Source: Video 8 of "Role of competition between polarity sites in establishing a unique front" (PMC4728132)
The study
The authors ask how a yeast cell comes to have a single front, the cortical site where the GTPase Cdc42 and its partners gather and a bud is made. They change how fast polarity proteins exchange between membrane and cytoplasm and follow the polarity sites.

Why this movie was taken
It combines two slow-exchange changes in one diploid strain (DLY18643, also lacking the bud-site gene RSR1). rdi1Δ removes the Rho-GDI that takes Cdc42 off the membrane; CDC24-38A-CAAX is a mostly nonphosphorylatable Cdc42 activator (GEF) with an added membrane anchor. Bem1-GFP, a scaffold protein, marks polarity sites. There is one panel, in inverted grey (darker means more Bem1-GFP); it is probably a maximum projection of a confocal z-stack, as in the paper's other movies. The cell was not treated with hydroxyurea. The bodies to the left and right of the large central cell at the start are pre-existing buds, thought to be from the previous cell cycle. The printed clock (h:min:s) runs from 0 to 38:15 over 18 frames, about 2 min 15 s apart. No scale is given.

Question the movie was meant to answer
When exchange of both factors is slowed, where is Bem1 concentrated over time, and what happens at each site and at the pre-existing buds?

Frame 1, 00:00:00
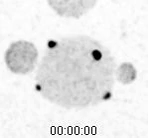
A budding yeast cell normally builds one front. Active Cdc42 at the cortex recruits the scaffold Bem1, which brings the GEF Cdc24 to activate more Cdc42 nearby. In other work, this positive feedback makes clusters compete for a shared cytoplasmic pool until one wins and directs actin and secretion into a single bud. Competition needs proteins to leave losing sites quickly. Here both routes are slowed: without Rdi1, Cdc42 leaves the membrane slowly, and the anchored, poorly phosphorylatable Cdc24 should stay there too. Without Rsr1, inherited landmarks should not choose the sites.

The mother cell has already polarized at four separate places, because Bem1-GFP forms four compact foci over a weak cytoplasmic background. Three sit at the cell's edge; the fourth and largest lies inside the outline, probably on cortex facing toward or away from the viewer and flattened by projection. The foci differ in size, so the sites may hold unequal shares of Bem1, though saturation hides differences within the darkest ones. The larger pre-existing bud has only diffuse Bem1, while the smaller has a faint patch at its outer cortex, possibly weak residual or new polarity. One frame cannot tell whether the four sites are coexisting stably or still competing, and none yet shows a clear bud.

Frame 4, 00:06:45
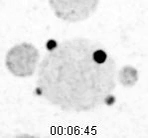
The four sites are starting to behave differently, and at least two are probably turning into buds. Polarized Cdc42 directs actin and secretion to its own patch, so the cortex there should push outward. The upper-left site, a flattened patch at first, becomes a round, Bem1-rich knob projecting beyond the mother's edge. The lower-right site also bulges outward and rounds up; its Bem1 becomes paler and more spread out, but its total signal rises by about a quarter. Spreading over growing bud membrane therefore explains the paling better than loss to stronger sites.

The largest site widens steadily and stays saturated, consistent with a bud growing toward or away from the viewer. The smallest site dips at 2:15, to a little over half its starting signal, then returns to about its starting total by 4:30, though less concentrated. It persists without clear growth. No site has vanished in nearly seven minutes, whereas in a normal-exchange cell from the same study, synchronized with hydroxyurea, a losing cluster came and went within about three. This fits weak or slow competition but does not rule it out. The older buds still lack a strong focus, and the smaller one's faint patch shifts and flickers.

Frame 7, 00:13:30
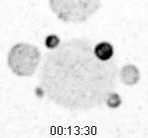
Three of the four sites are now growing as separate buds, so the mother is building several fronts at once. The upper-left, largest and lower-right sites all expand steadily into rounded bodies. Bem1 is turning from solid spots into shells around paler centres, as expected when a membrane-bound scaffold lines a swelling bud's cortex. The largest also shifts outward toward the mother's edge, supporting a bud tilted out of the image plane.

The lower-right bud reaches about the same width as the upper-left one with little more than half its Bem1 signal. Growth therefore does not simply track Bem1 abundance, perhaps because modest active Cdc42 is enough to direct secretion. Its Bem1 pales as it spreads over new membrane, but the total in the bud rises by more than half in this interval, so it shows no net loss to other sites.

The smallest site dips sharply at 11:15 and recovers most of its signal by 13:30 as a slightly wider patch lying along the mother's edge. It fluctuates rather than fading steadily, but it has not clearly bulged, so it may be stalled. The smaller old bud's outer-cortex Bem1 strengthens at 11:15 but is gone by 13:30, and the larger has only a faint outer patch at 11:15, so neither shows lasting repolarization.

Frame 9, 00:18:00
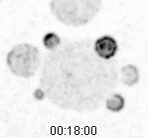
All four sites are now growing as buds, including the one I called possibly stalled. The smallest site stays a thin patch along the mother's edge through 15:45, then by 18:00 has bulged outward into a rounder body with a paler centre, so its modest Bem1 pool apparently still supports slow growth.

The three larger buds keep swelling, and their Bem1 is becoming uneven along the cortex. The upper-left bud holds it in a cap facing away from the mother and the lower-right bud in an outer crescent, probably because active Cdc42 is concentrated towards the tips. The largest bud drops mostly out of saturation to show a patchy rim; its inner spots are probably patches on cortex facing toward or away from the viewer, though internal membranes are possible.

Bem1 thins per area mainly because it covers more surface: the lower-right bud's total signal rises by about a quarter as it enlarges, the smallest gains too, and the upper-left one changes little. Meanwhile the mother's diffuse Bem1 has fallen to about half its starting level, while a neighbouring cell has faded much less. Bleaching alone is therefore unlikely to explain it, and the growing buds are probably drawing on the mother's cytoplasmic pool. The old buds show only faint, shifting cortical Bem1.

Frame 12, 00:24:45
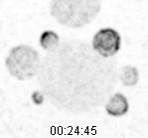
All four buds keep growing through this interval, and even the weakest site is gaining Bem1. The smallest bud moves outward and widens, more along the mother's edge than away from it, and its Bem1 rises by over half, strengthening from 22:30 along the outer cortex, so its earlier dips were not the start of elimination. The lower-right bud also gains about a third and now matches or exceeds the upper-left bud's total. This supports coexistence: polarity proteins that leave the membrane slowly probably cannot drain quickly from a weak site to a strong one.

Within each bud, Bem1 is still being redistributed. The upper-left bud keeps its outer cap while its mother-facing side clears, consistent with growth focused at the tip. The lower-right bud loses its roundness, broadening away from the mother between two stretches of strong cortical Bem1, probably because secretion follows that uneven Cdc42 activity. The largest bud's patches rearrange between frames before its strongest Bem1 settles into outer arcs at 24:45; it pales overall, but its total signal stays nearly level, so the paling is mainly spreading over growing membrane.

The smaller old bud's faint patch at 22:30 fades again, so neither old bud has durably repolarized.

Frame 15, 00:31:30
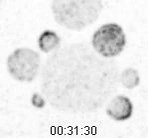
The four buds keep coexisting but are distributing Bem1 differently. In the largest, the dominant outer arcs break into separate patches along the rim by 27:00, and by 31:30 small patches cover much of the surface. Its Bem1 is more spread out than before, yet the outer rim still carries about one and a half times as much as the mother-facing rim. This bud also swells most and stays round, so secretion may be broad but is probably not even. In wild-type cells, growth switches from the tip to the whole surface in large buds (PMC7409549), and this spreading could be a step toward that. The upper-left and lower-right buds share the mother's cytoplasm and stay more strongly polarized, so a cell-wide signal alone would not explain the difference; bud size or local Cdc42 regulation may matter.

The lower-right bud rounds up again while its Bem1 settles into a strong crescent facing away from the mother, so its earlier angular shape was transient. Its total Bem1 now exceeds the upper-left bud's, whose cap thins into a longer outer arc as it slowly enlarges. The smallest bud keeps its Bem1 total and broadens slightly along the mother's edge. The smaller old bud's faint outer patch shifts position without building up.

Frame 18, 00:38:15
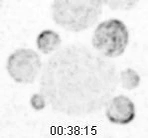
All four polarity sites have survived to the end as buds, with no winner after 38 minutes. This fits slow exchange of Cdc42 and its GEF keeping sites from draining one another. In the same study, one cell lacking only Rdi1 went from four Bem1 clusters to one in under ten minutes, though another kept two and budded twice. One cell cannot prove the cause. Larger cells and more polarity protein also favour coexistence in other yeast (PMC8116050), and this mother is not matched for size.

Bem1 still rearranges within each bud over minutes. In the largest, the outer bias sharpens at 33:45, when the outer rim has about twice the Bem1 of the mother-facing rim, and a far-side arc forms at 36:00 while the mother-facing side pales. The looser coverage at 31:30 was therefore not a lasting switch to even growth. The lower-right bud's crescent slides around its outer cortex and splits into two stronger patches, and its total Bem1 keeps rising. The upper-left cap fades, then refocuses. Local feedback probably keeps rebuilding these clusters. The smallest bud extends outward and rounds up, with Bem1 along its rim.

The larger old bud gains a brief outer crescent at 33:45 that fades by 36:00. The smaller keeps only a weak outer patch, so neither clearly repolarizes.

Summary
Active Cdc42 recruits Bem1, which brings in the GEF to activate more Cdc42. In normal cells, clusters compete for these proteins until one remains and directs secretion into a single bud. In this mother, with exchange of Cdc42 and its GEF slowed, four compact Bem1 sites are present at 0:00 and all become buds. Two bulge by 6:45, and three are growing as rounded bodies with Bem1 shells by 13:30. The weakest site fluctuates, dipping at 2:15 and 11:15, but is a small round bud by 18:00 and gains over half again as much Bem1 by 24:45.

As the buds swell, Bem1 thins from solid spots into caps, crescents and patches, mostly facing away from the mother. Spreading over new membrane explains most of this, because the bud totals mostly rise or hold: the lower-right bud gains several-fold, the smallest nearly doubles, the largest rises and then levels off with a fall only at the end, and the upper-left one declines slowly after about 13:30. The mother's diffuse Bem1 falls by roughly 60%, about twice the loss in a neighbouring cell, so the buds probably draw on it as well as bleaching. Bem1 keeps moving within each bud: the largest is patchiest at 31:30 but never loses its outer enrichment, which sharpens at 33:45. All four buds persist to the end, at different sizes, while the two old buds barely change in size.

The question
Bem1 stays concentrated at the same four sites throughout. Each site becomes a bud, first as a spot (0:00), then as a shell or cap (13:30, 18:00), then as uneven cortical patches and crescents (31:30, 38:15). No site disappears, and no new lasting site forms on the mother. The pre-existing buds hold diffuse Bem1 with faint, shifting cortical patches; they neither build a strong focus nor clearly grow.

The movie answers where Bem1 goes and the fate of the sites clearly for this cell. It answers why only partly: it shows one cell, starts after the sites have formed, and does not measure exchange. Other movies of the study, of hydroxyurea-synchronized cells, give partial comparisons. With normal exchange, an extra cluster vanished within about three minutes; one cell lacking only Rdi1 resolved four clusters to one between about 8 and 16 minutes on its own clock, while another kept two. Four survivors for 38 minutes fits the double change slowing competition further, but none of these cells is a matched control.

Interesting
1. The lower-right bud has little more than half the Bem1 of the upper-left at 13:30, yet matches it in width then and is wider by 20:15, before its total Bem1 catches up at about 24:45. Growth may depend on Cdc42 activity or delivered secretion more than on total Bem1, and the weaker site can then gain. The order is fairly certain, the cause is not. Imaging Bem1 with a Cdc42-GTP reporter and a secretory vesicle marker in 3D would test this.

2. The old buds have about one and a half times the mother's diffuse Bem1 at 0:00, and roughly twice by the end as the mother is depleted. They may be sealed off with their own pools, which fits the growing gap, or a large vacuole may exclude Bem1 from much of the mother. Confidence is low to moderate, because projection affects intensity. Photobleaching the mother's cytoplasm would show whether the old buds share it, and a vacuole dye would test exclusion.

3. Bem1 patches keep rearranging within buds although competition between buds seems weak. Bem1 itself is not anchored here, and in otherwise normal cells it recovers at the cortex with a half-time near 9 seconds (PMC7409549), so patches could move by exchange as well as by diffusion along the membrane. Clusters may compete over short distances inside one bud. The movement is clear, but the mechanism is a guess. Faster imaging and photobleaching of single patches would separate lateral movement from exchange with cytoplasm.

